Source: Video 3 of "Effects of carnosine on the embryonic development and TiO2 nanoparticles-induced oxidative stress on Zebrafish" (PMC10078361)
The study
The authors keep zebrafish embryos, one per well at about 26 °C, in water with different concentrations of the dipeptide carnosine or with titanium dioxide nanoparticles. They follow development up to 96 hours post fertilization (hpf), and separately study oxidative stress in larvae.

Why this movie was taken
It belongs to a set of ten recordings of controls and of 0.1, 1, 10 and 20 mM carnosine, each at 48 and 72 hpf. This one is 0.1 mM carnosine, the lowest dose, at 48 hpf, with no nanoparticles. Exposure began from eggs collected within 4 hpf. It is a single view through a binocular microscope with a camera, with no fluorescent marker; colours are those of the specimen and the lighting. Strain, magnification, frame interval and scale are not given; there is no clock or scale bar. The "clideo.com" text is a watermark of the video file.

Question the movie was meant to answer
What do the form, heartbeat and any movement of an embryo look like at 48 hpf in 0.1 mM carnosine?

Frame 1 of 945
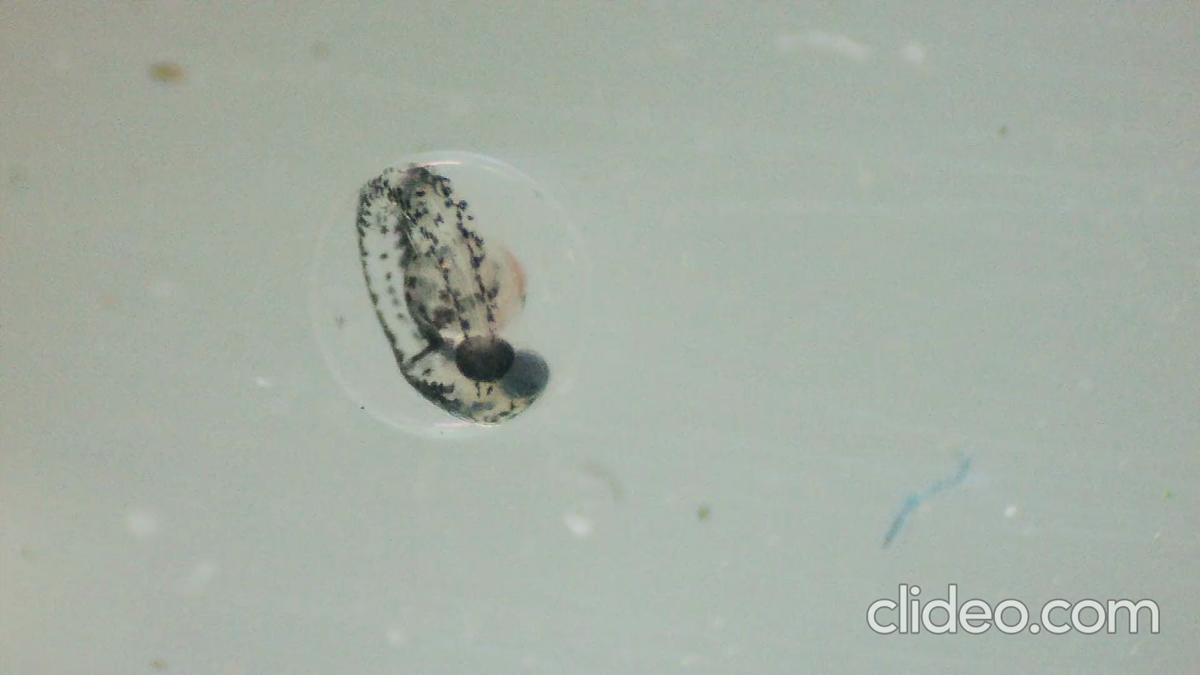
This is a zebrafish embryo at about two days, still inside its chorion, the clear shell through which water, oxygen and small solutes exchange. Yolk feeds the embryo, and by this age in normal development a two-chambered heart drives red blood cells through the trunk and over the yolk. Spinal circuits and functional muscle already allow spontaneous or touch-evoked bends, and hatching, which usually comes between 48 and 72 hpf, depends on hatching-gland proteases softening the chorion, helped by movement.

The embryo here fits that stage. Its retinal pigment epithelium has darkened both eyes, and neural crest-derived melanophores have laid down melanin in rows along the trunk and tail. The body has outgrown its shell, so the tail folds back beside the trunk toward the head. A reddish rim at the yolk's edge is probably haemoglobin-bearing blood crossing the yolk or collecting near the heart. The tissue is translucent rather than opaque, which argues against widespread death, though one still frame cannot show a heartbeat.

The test is whether 0.1 mM carnosine, a histidine-containing dipeptide with buffering and antioxidant activity, leaves form, heartbeat and movement normal. I see no gross malformation, but folding could hide mild curvature or oedema, and without a control no carnosine effect can be inferred.

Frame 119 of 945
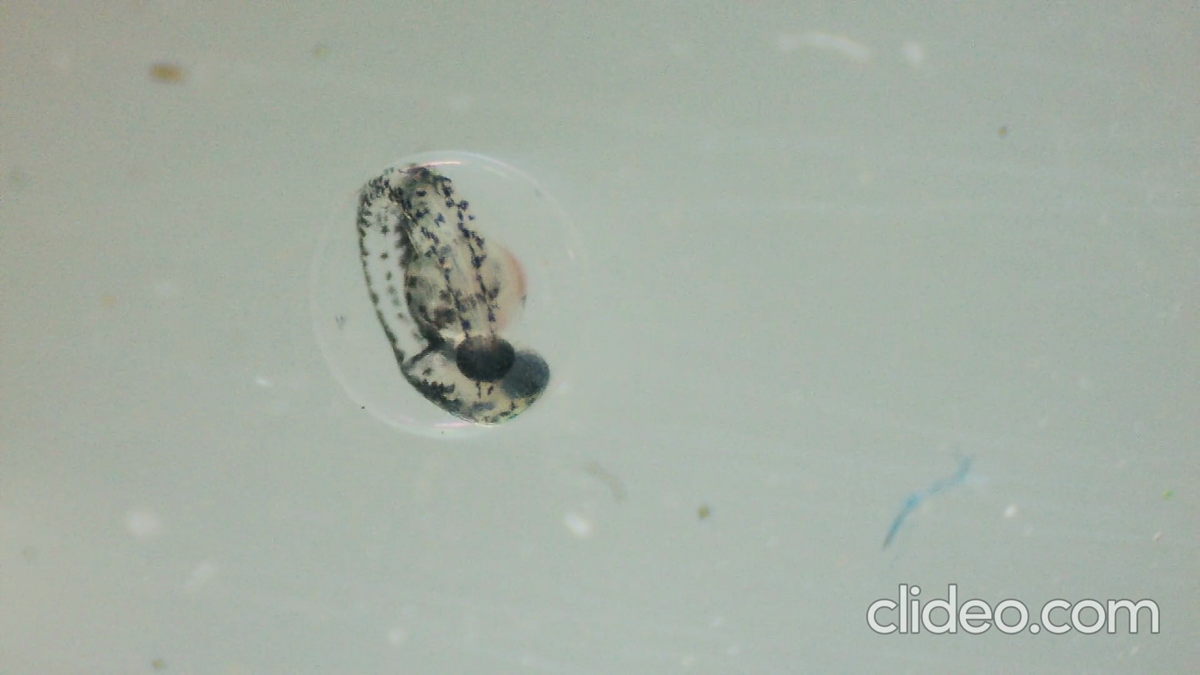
The heart is beating in this interval, while the rest of the embryo lies still. Between the head end of the reddish rim and the eyes, at the front of the yolk where the zebrafish heart lies, a small patch of tissue reddens and pales regularly, about once every six frames, or some twenty times. A neighbouring patch on the rim's side does the same out of step, as expected if atrium and ventricle fill in turn, though the two chambers are not separately outlined here. The swing is faint beside the dark pigment and easily missed between widely spaced frames.

The reddish rim itself shows no such rhythm. It is probably venous blood on its way to the heart, where arriving red cells replace those leaving, so the colour stays steady.

Trunk, folded tail and eyes keep one posture, with no coil or tail flick. In other zebrafish, spontaneous coiling peaks around the end of the first day, with a second rise near 38 hpf in one assay (PMC10293418), and embryos at this age may lie still for long spells. Stillness with a beating heart points to rest rather than decline, and not to sedation by carnosine in particular.

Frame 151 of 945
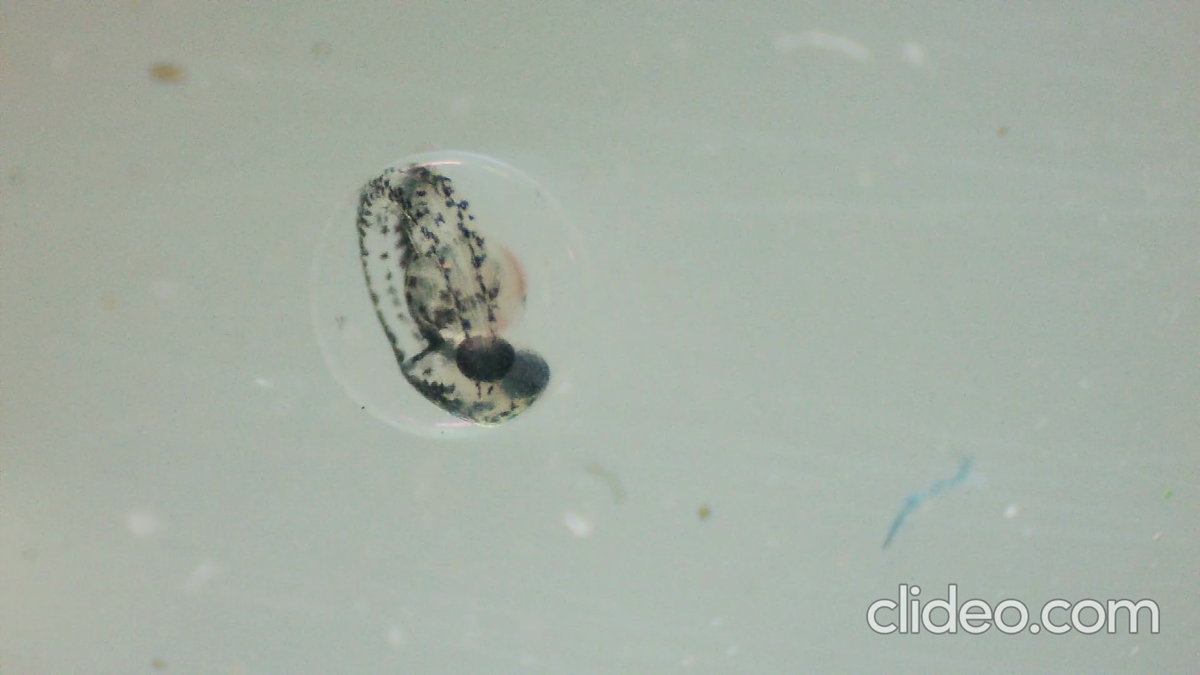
The heart keeps beating at the same pace, about one beat every six frames, with its two neighbouring patches between the eyes and the head end of the reddish rim filling out of step. The alternation is as strong as before, so the rhythm is steady and not a passing flicker.

The rest of the embryo stays still, with head, folded tail and yolk in the same positions and no bend or turn. The chorion keeps its round outline, so hatching has not begun, although enzymatic softening of the shell could be under way without showing.

The reddish rim on the yolk varies only slightly and without the heart's rhythm. A wide vein, with blood passing through continuously, would damp the pulse in this way. Whether its blood is moving cannot be seen directly at this magnification, and nothing here separates an effect of 0.1 mM carnosine from an ordinary resting embryo.

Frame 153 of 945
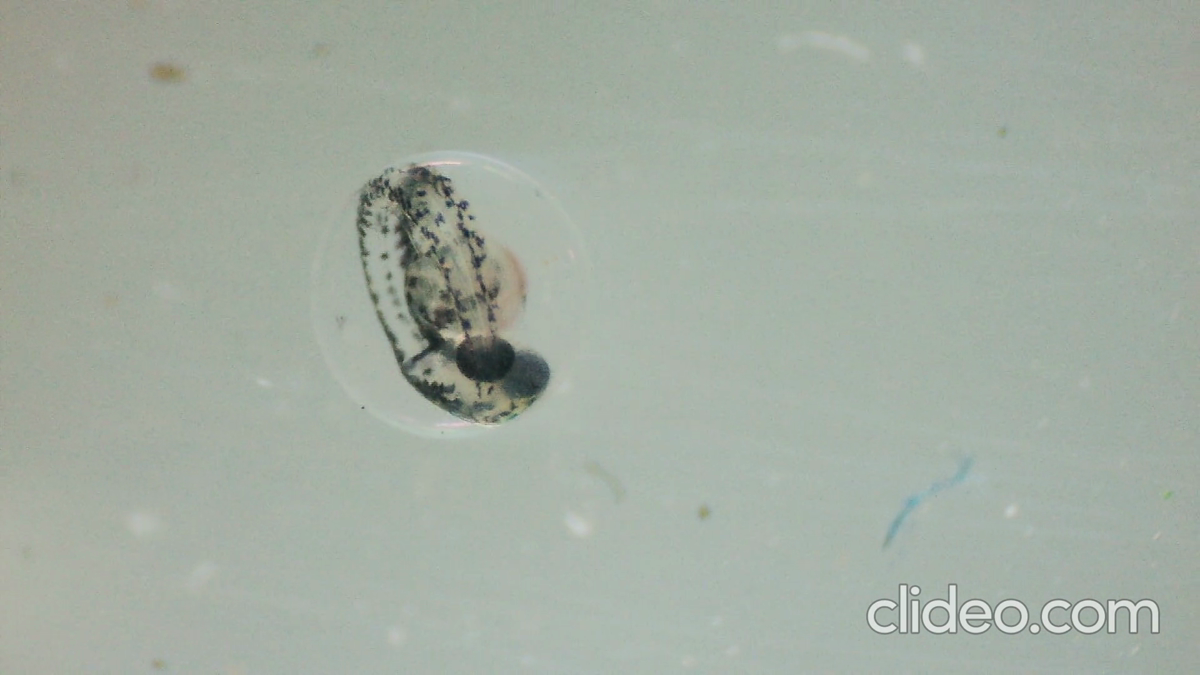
The heart moves through part of one beat here. These two frames span only about a third of a beat, and the patch next to the head end of the reddish rim darkens between them, as a chamber filling with blood would. One such step could not be told from noise alone, but it fits the regular beat already running at this place.

The rim of probable venous blood is unchanged over the same two frames, so it is not emptying with the beat. Trunk, folded tail and eyes hold position, the melanophore rows keep their spacing, and the chorion stays round. So short an interval adds nothing about bends or about 0.1 mM carnosine.

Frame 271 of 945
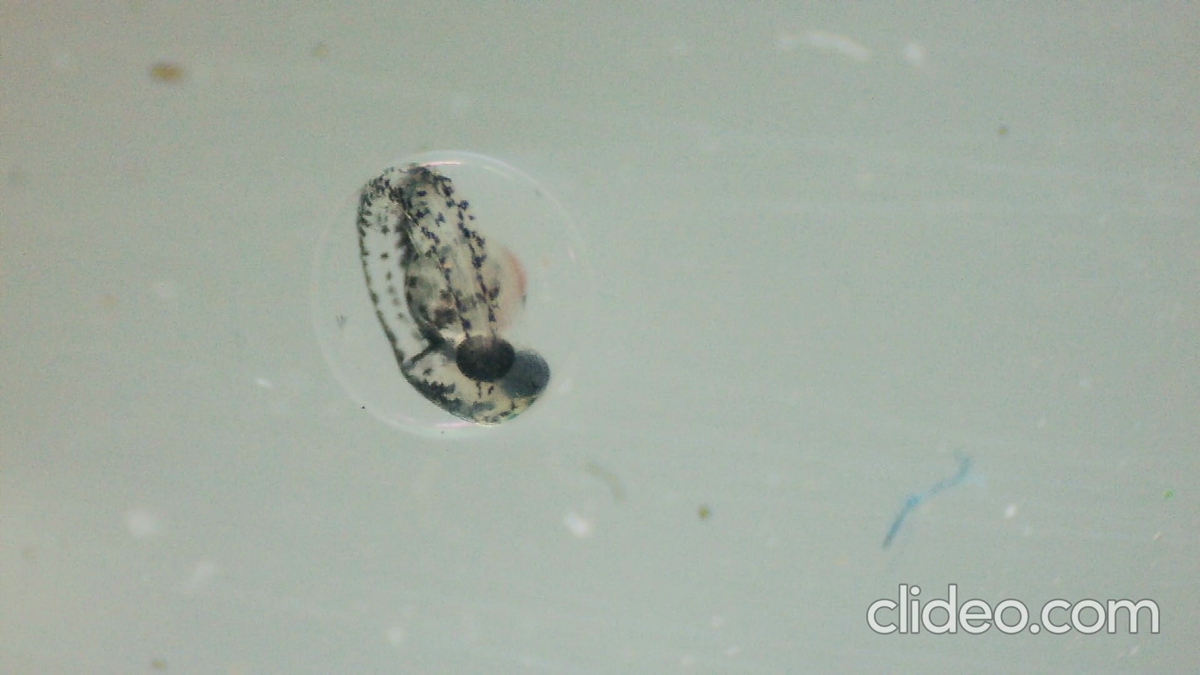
The heart goes on beating about once every six frames, in the narrow gap between the eyes and the near end of the reddish crescent. The rest of the embryo stays at rest: trunk, folded tail and eyes hold the same posture, and the chorion remains round and closed.

The crescent on the outer edge of the yolk varies from frame to frame without a trend and without the heart's rhythm. Its place explains why. In normal embryos at this age, the broad common cardinal veins carry blood over the yolk to the heart, which lies near the head. The crescent runs along the yolk and its head end meets the beating patches, so it is probably venous blood leading into the heart rather than the heart itself. The untreated embryo filmed at 48 hpf in the same study shows the same arrangement, a reddish band on the yolk beside a beating heart. A working heart at its outlet makes flow in this vein likely, though moving cells are not resolved.

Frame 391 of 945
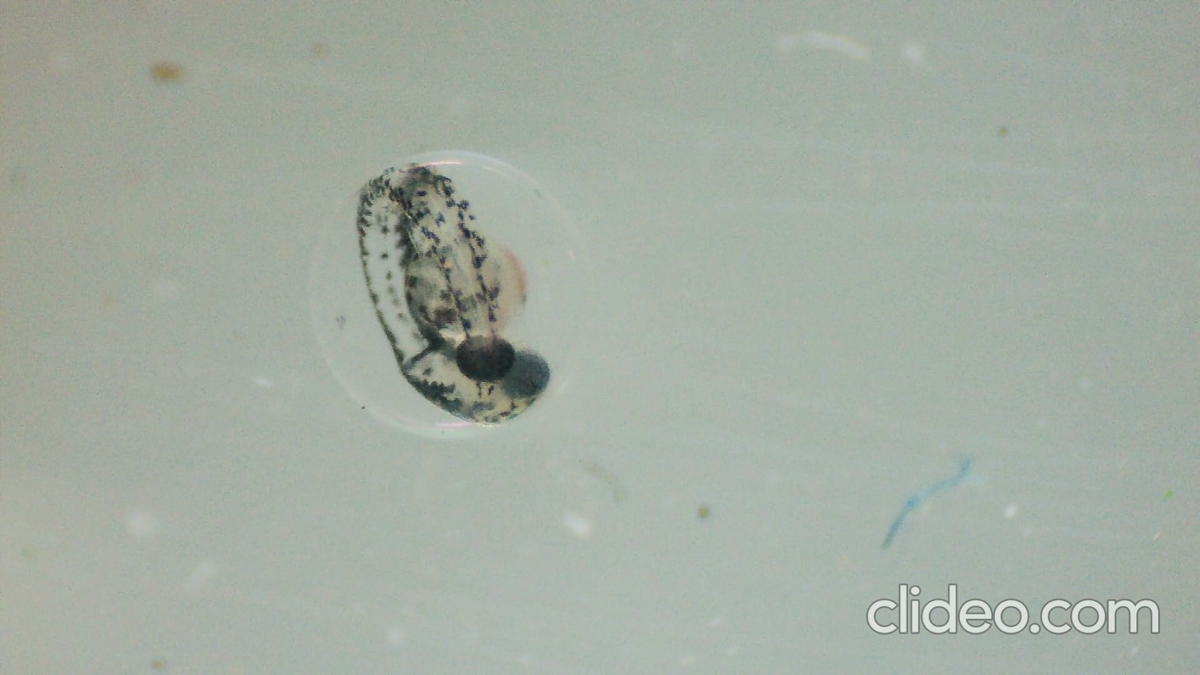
The heart beats steadily through this interval, still about once every six frames, so the embryo is alive and its pacemaker regular while trunk, folded tail and eyes hold one posture in a round, closed chorion. This extends the quiet spell without showing whether the embryo can move. A touch test would separate rest from paralysis, because an embryo of this age normally answers touch with a vigorous bend.

The probable venous blood keeps its place and crescent shape along the outer yolk, and its slight changes in strength follow no trend. It is neither spreading nor draining away, so there is no sign of a growing haemorrhage or of blood progressively pooling. With the heart beating at its head end, steady flow through the common cardinal vein is the likelier reading, though stagnant blood in part of it is not excluded. The melanophores also keep their outline and spacing, so their melanin shows no visible aggregation or dispersal. Any effect of 0.1 mM carnosine remains unresolved.

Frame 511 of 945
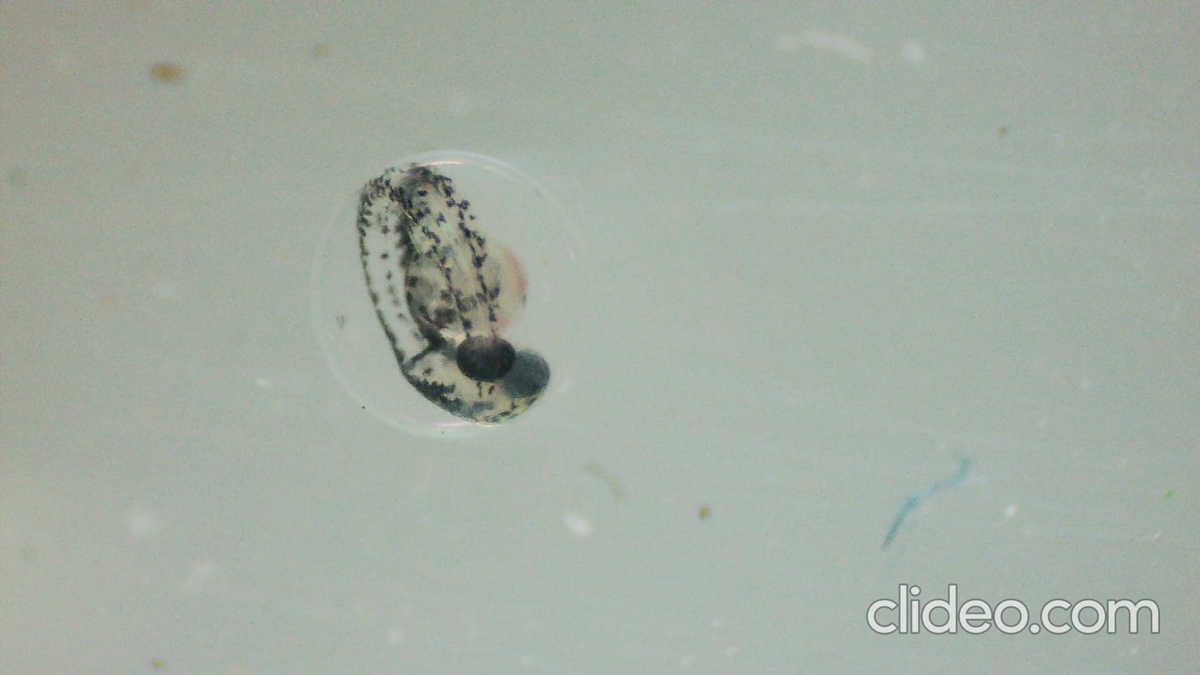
The heart is still at work, though its beat is now sampled poorly. Its patches between the eyes and the reddish crescent keep reddening and paling as strongly as before, but the recording now renews its picture only about every five frames, nearly one beat, so the pulse appears as a slower swing. That swing is what the earlier six-frame beat would give at this sampling, so it should not be read as a slowing heart.

The body is resting. Trunk, folded tail and eyes keep the same posture, and the chorion stays round and closed, so neither a lasting turn nor hatching has occurred by just past the middle of the recording. A brief bend that returned to this posture could fall between renewed pictures.

The crescent of probable venous blood holds its place, the yolk keeps its outline and the tissue has not clouded. With the beating heart, these show no acute deterioration while the embryo is being filmed. Any effect of 0.1 mM carnosine remains unresolved.

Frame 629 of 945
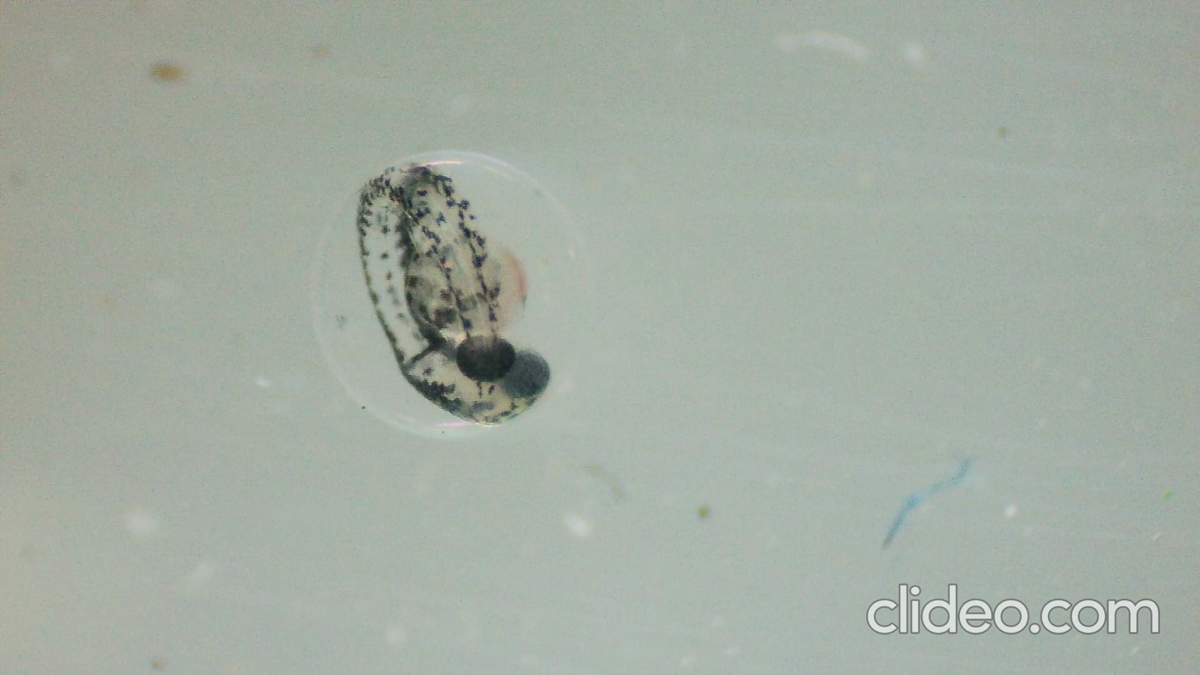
The embryo is still at rest, with trunk, folded tail and eyes in the same posture and the chorion round and closed. Its heart cannot be followed in this interval, because the recording now renews its picture about every six frames, almost exactly once per beat. Each new picture then catches the heart at nearly the same point of its cycle, and the patches by the eyes seem almost still. This apparent pause comes from the sampling and is no evidence of a stopped heart.

The folded posture does not hide the heart. In normal embryos at this age it lies under the head, just in front of the yolk. Here the pigmented tail crosses the yolk and reaches the nearer eye, but a window stays open between the tail, the far eye and the end of the venous crescent, and that is where the earlier beating was seen. The tail may still cover part of a chamber.

The probable venous blood keeps its crescent, and the unchanged yolk and translucent tissue give no sign of acute deterioration, but do not show whether 0.1 mM carnosine has any effect.

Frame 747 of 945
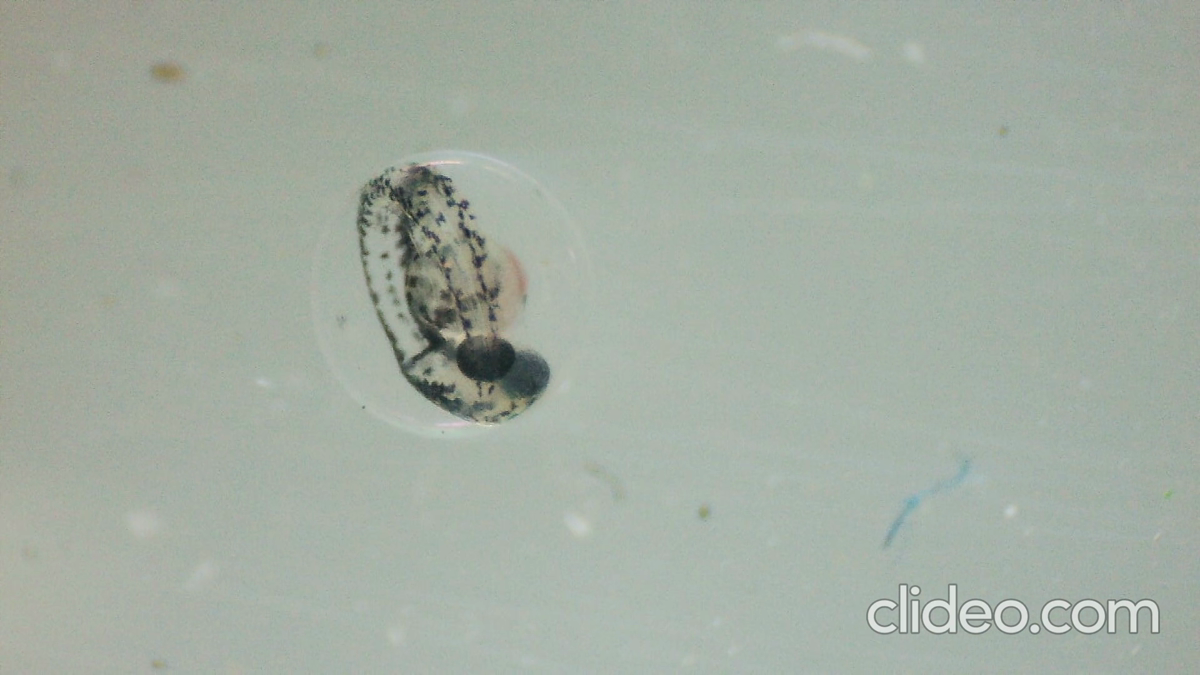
The heart's patches between the eyes and the venous crescent swing strongly again, reddening and paling out of step with each other. Pictures now arrive more than one beat apart, so single beats are skipped, but the swings fit the same pace of about one beat every six frames as earlier in the film. The body remains at rest: trunk, folded tail and eyes keep the same posture, the chorion stays round and closed, and the crescent of probable venous blood is unchanged.

The fluid between embryo and chorion adds a little evidence. In normal embryos a strong bend stirs this perivitelline fluid and often turns the body inside the shell. Here the embryo has not turned, and a small speck within the chorion's outline has not shifted, so a vigorous movement between samples looks less likely, though a slight twitch is still possible. The speck may be stuck to the shell, which would weaken this. The fluid also stays clear, with no visible blood or yolk leaking into it, so the body surface is probably intact. Any effect of 0.1 mM carnosine remains unresolved.

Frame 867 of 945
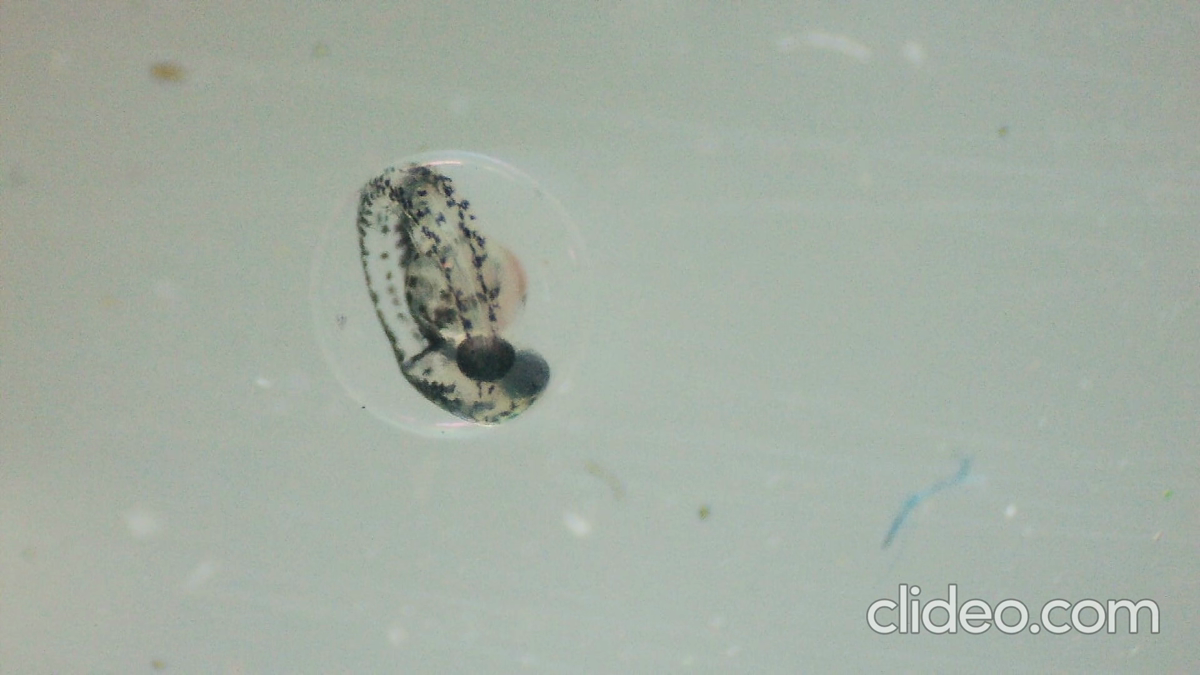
The heart keeps beating in the window between the eyes and the venous crescent. Its patches redden and pale in a regular cycle across successive pictures, which fits the same pace of about one beat every six frames, although pictures now come more than a beat apart. The body remains at rest in its closed chorion, with trunk, folded tail and eyes in the same posture and no bend or acute deterioration.

The intact chorion should not be read as delayed hatching. Zebrafish development slows with cooling, and by the usual temperature correction 48 hours at about 26 °C corresponds to roughly 41 hours at the standard 28.5 °C, before most embryos hatch. The untreated embryo filmed at 48 hpf in the same study is also still in its chorion. The dark eyes and well-filled melanophore rows show that melanin production has gone ahead, so I see no obvious developmental lag at 0.1 mM carnosine, though one embryo of each kind, filmed differently, cannot exclude a small one.

